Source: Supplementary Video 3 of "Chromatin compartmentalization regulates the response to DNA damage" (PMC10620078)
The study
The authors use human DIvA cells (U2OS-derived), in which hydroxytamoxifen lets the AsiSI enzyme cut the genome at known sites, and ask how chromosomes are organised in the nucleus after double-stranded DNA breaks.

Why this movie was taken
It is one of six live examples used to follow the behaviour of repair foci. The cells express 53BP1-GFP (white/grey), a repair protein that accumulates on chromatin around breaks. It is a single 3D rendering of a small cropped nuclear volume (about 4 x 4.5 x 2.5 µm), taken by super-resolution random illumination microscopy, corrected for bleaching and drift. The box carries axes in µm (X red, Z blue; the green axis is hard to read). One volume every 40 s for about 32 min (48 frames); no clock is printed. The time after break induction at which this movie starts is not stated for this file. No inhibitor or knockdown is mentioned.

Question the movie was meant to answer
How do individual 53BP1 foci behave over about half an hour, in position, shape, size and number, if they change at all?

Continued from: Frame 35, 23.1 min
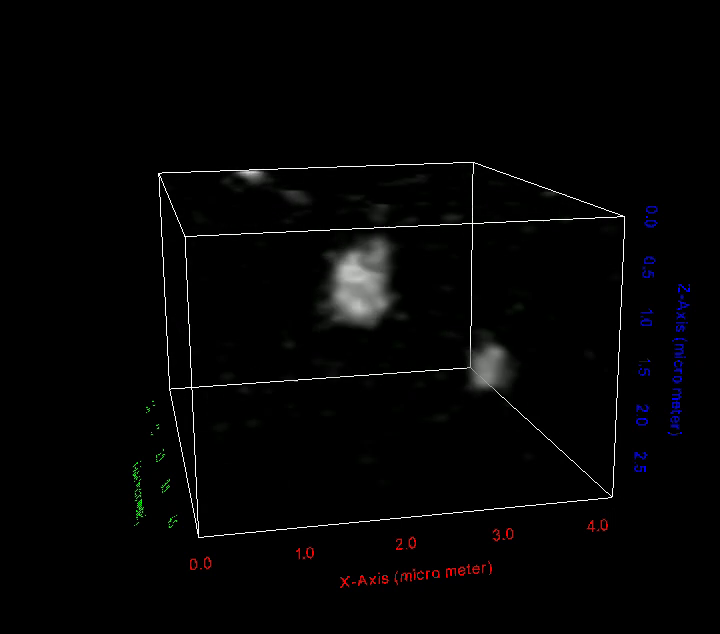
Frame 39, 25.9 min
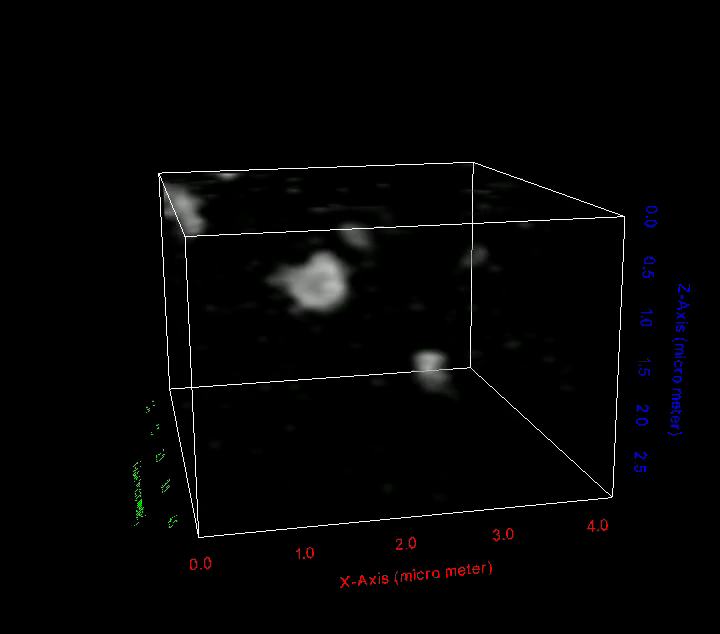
The adhered domains now come partly apart. By 23.8 min the dimmer 53BP1 lobe beside the notch appears to have swung outward, joined to a rounder main body only by a faint bridge. The lobe is clearly larger than at 23.1 min, so rotation into view, new recruitment or a separate focus coming alongside are also possible. At 24.5 min the lobe breaks into a forked remnant across a gap, while a loose arc frays from the main body's other side. The remnant touches again at 25.2 min, when the main body shows several bright cores. By 25.9 min that body is a single rounded mass about 0.75 µm across, with one pointed flank, and a small, dim remnant lies beyond a dark gap. Reversible bridging between separately tethered chromatin fits this, with the lobe losing 53BP1 or partly leaving the crop. The smooth body need not mean its cores have mixed, since similar rounding reversed after 19.1 min.

The small new focus persists, changing shape each step, though its outline ends about a third smaller. It moves about 0.6 µm in the same direction as the main body's roughly 0.5 µm, so shared nuclear motion or residual drift may explain most of it. Another body brightens against a border by 25.9 min, probably by entering.

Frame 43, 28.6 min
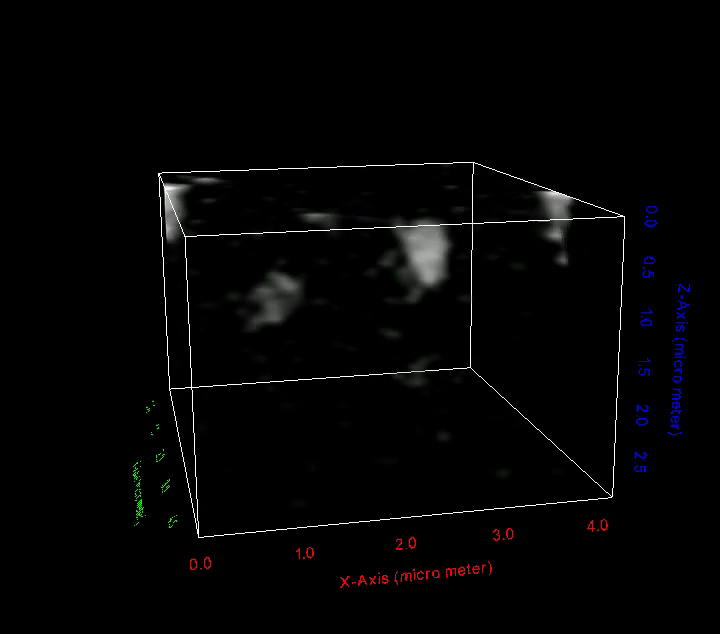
The main damaged domain loses its compact 53BP1 coat, while another body builds up nearby. By 26.6 min the smooth body of 25.9 min is dim and frayed, confirming that its rounding was temporary. It partly regathers at 27.2 min, opens into a broken ring of small lobes around a 53BP1-poor centre at 27.9 min, and is a smaller, ragged remnant by 28.6 min. It appears to stay inside the volume while other foci remain bright, so 53BP1 unbinding or chromatin loosening is likelier than exit or uniform signal loss. Earlier fraying reversed, so repair cannot be inferred.

The small focus fragments by 27.2 min and leaves scraps, after about five minutes as a distinct body. Meanwhile, a dim body grows over several steps into a bright wedge; recruitment or entry could explain it.

In the last step all these bodies shift roughly 0.3 to 0.4 µm the same way, suggesting nuclear motion or residual drift. This probably narrows the corner focus and helps bring a new one in at the opposite border.

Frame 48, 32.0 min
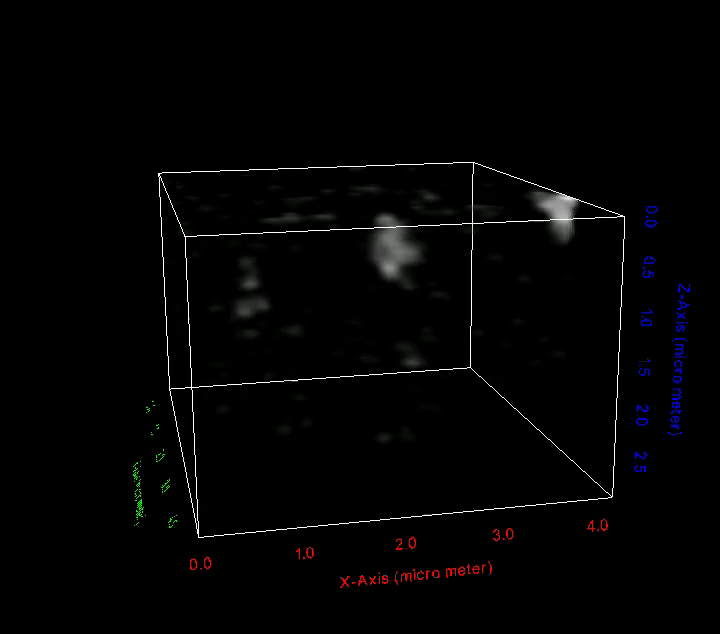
The main damaged domain regathers its 53BP1 once more and then largely loses it as the movie ends. From a thin strip at 29.3 min it rebuilds into a rounded body roughly 0.5 µm across by 30.6 min, so the fraying at 28.6 min was again reversible. Even then it holds only about a tenth of the projected 53BP1 signal of the pair at the start. It is smaller by 31.3 min, and within the last 40 s it breaks into a few dim scraps. Unbinding of 53BP1 or chromatin loosening probably explains this, but exit through the near or far face is possible, and recovery or repair would need later frames.

The neighbouring wedge rounds into lobes, compacts, opens around a 53BP1-poor pocket at 30.6 min and ends irregular and dimmer. This domain therefore shows the same restless substructure as the main one.

The opposite corner foci trade places as bodies shift one way by 30.0 min and back by 31.3 min, so shared motion probably carries them across the borders. Over half an hour, 53BP1 foci here touch, split, fray and regather, without a clearly completed fusion. Meanwhile the main domain travels roughly 2 µm across the crop and loses most of its 53BP1 in uneven steps.

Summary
53BP1-GFP marks chromatin modified around double-strand breaks. In other work, ATM, γH2AX, RNF8 and RNF168 recruit it, and self-association strengthens its binding. Two compact damaged domains start apart. They bridge by 2.0 min, appear to reopen at 2.7 min, rejoin, and the smaller loses its identity by 6.1 min. A third body, newly assembled or moved in, appears around 5 min and joins the main domain by 7.5 min. The two then slide and rotate against each other with a recurring 53BP1-poor seam (clear at 12.3 and 13.6 min). They look like one smaller body at 19.1 min, but parts show again at 21.8 min and come apart at 24.5 min. The main domain's projected 53BP1 signal falls in uneven steps from about 14 min. It frays at 28.6 min, regathers by 30.6 min to about a tenth of the starting pair's signal, and ends as scraps at 32.0 min. Reversible 53BP1 bridges between separately tethered chromatin scaffolds probably explain the contacts. Several border foci change mainly by crossing the crop edge.

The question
Partly answered. Individual foci are not static. They move by tenths of a micrometre and reshape within 40 s, with contact (2.0, 7.5 min), separation (24.5 min; less securely 2.7 min), fraying (10.9, 28.6 min) and recovery (11.6, 30.6 min). Much of the position change is shared: neighbouring foci often step the same way, and the main domain travels roughly 2 µm in all. In other U2OS cells 53BP1 foci stay within a submicron range, with a mean square displacement near 0.7 µm² in an hour (PMC3961414), so nuclear movement or residual drift probably carries much of this. Shape change and reversible contact are the clearest findings. A lasting fusion is not shown, since the apparent merger at 19.1 min did not last; the smaller domain's loss at 6.1 min could be absorption or dispersal. The main domain's size and brightness clearly fall, though how much is 53BP1 loss, hidden depth or exit is uncertain. Number is least certain, because the crop is small and bodies cross its borders. Frequency, repair and drug dependence cannot be judged from this single volume; in another recording of the series (Example 1) touching foci keep one outline for several minutes, so the outcome varies.

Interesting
First, touching domains keep or regain a boundary for many minutes (7.5 to 13.6 min). This could mean that 53BP1 coats adhere while chromatin cores stay separate. Other work describes 53BP1 foci as droplet-like, with frequent fusion and fission, but notes that fusion seen by ordinary microscopy cannot tell liquid mixing from clustering, and that bridged chromatin can also fuse (PMC9602295). Confidence is moderate, because overlap in depth can mimic seams. Tagging two AsiSI loci in different colours, bleaching half a joined focus, and using an oligomerization-deficient 53BP1 would test it.

Second, foci fray and regather within one or two steps (10.9 to 11.6 min) or over about two minutes (28.6 to 30.6 min). 53BP1 may rebind a persisting chromatin mark. Elsewhere, irregular 53BP1 foci change shape and exchange 53BP1 faster than compact ones (PMC12461648). Confidence is low to moderate, since straight-edged outlines at 2.7 and 21.8 min suggest motion between optical slices, and late signal is weak. Faster imaging with a chromatin label and a second damage-mark reporter would separate these.

Third, 53BP1-poor pockets open transiently inside foci (22.5, 27.9, 30.6 min). They could be resected or BRCA1-containing regions, or simply gaps between chromatin loops. Confidence is low. Co-imaging RPA or BRCA1 with a cell-cycle marker would test this.

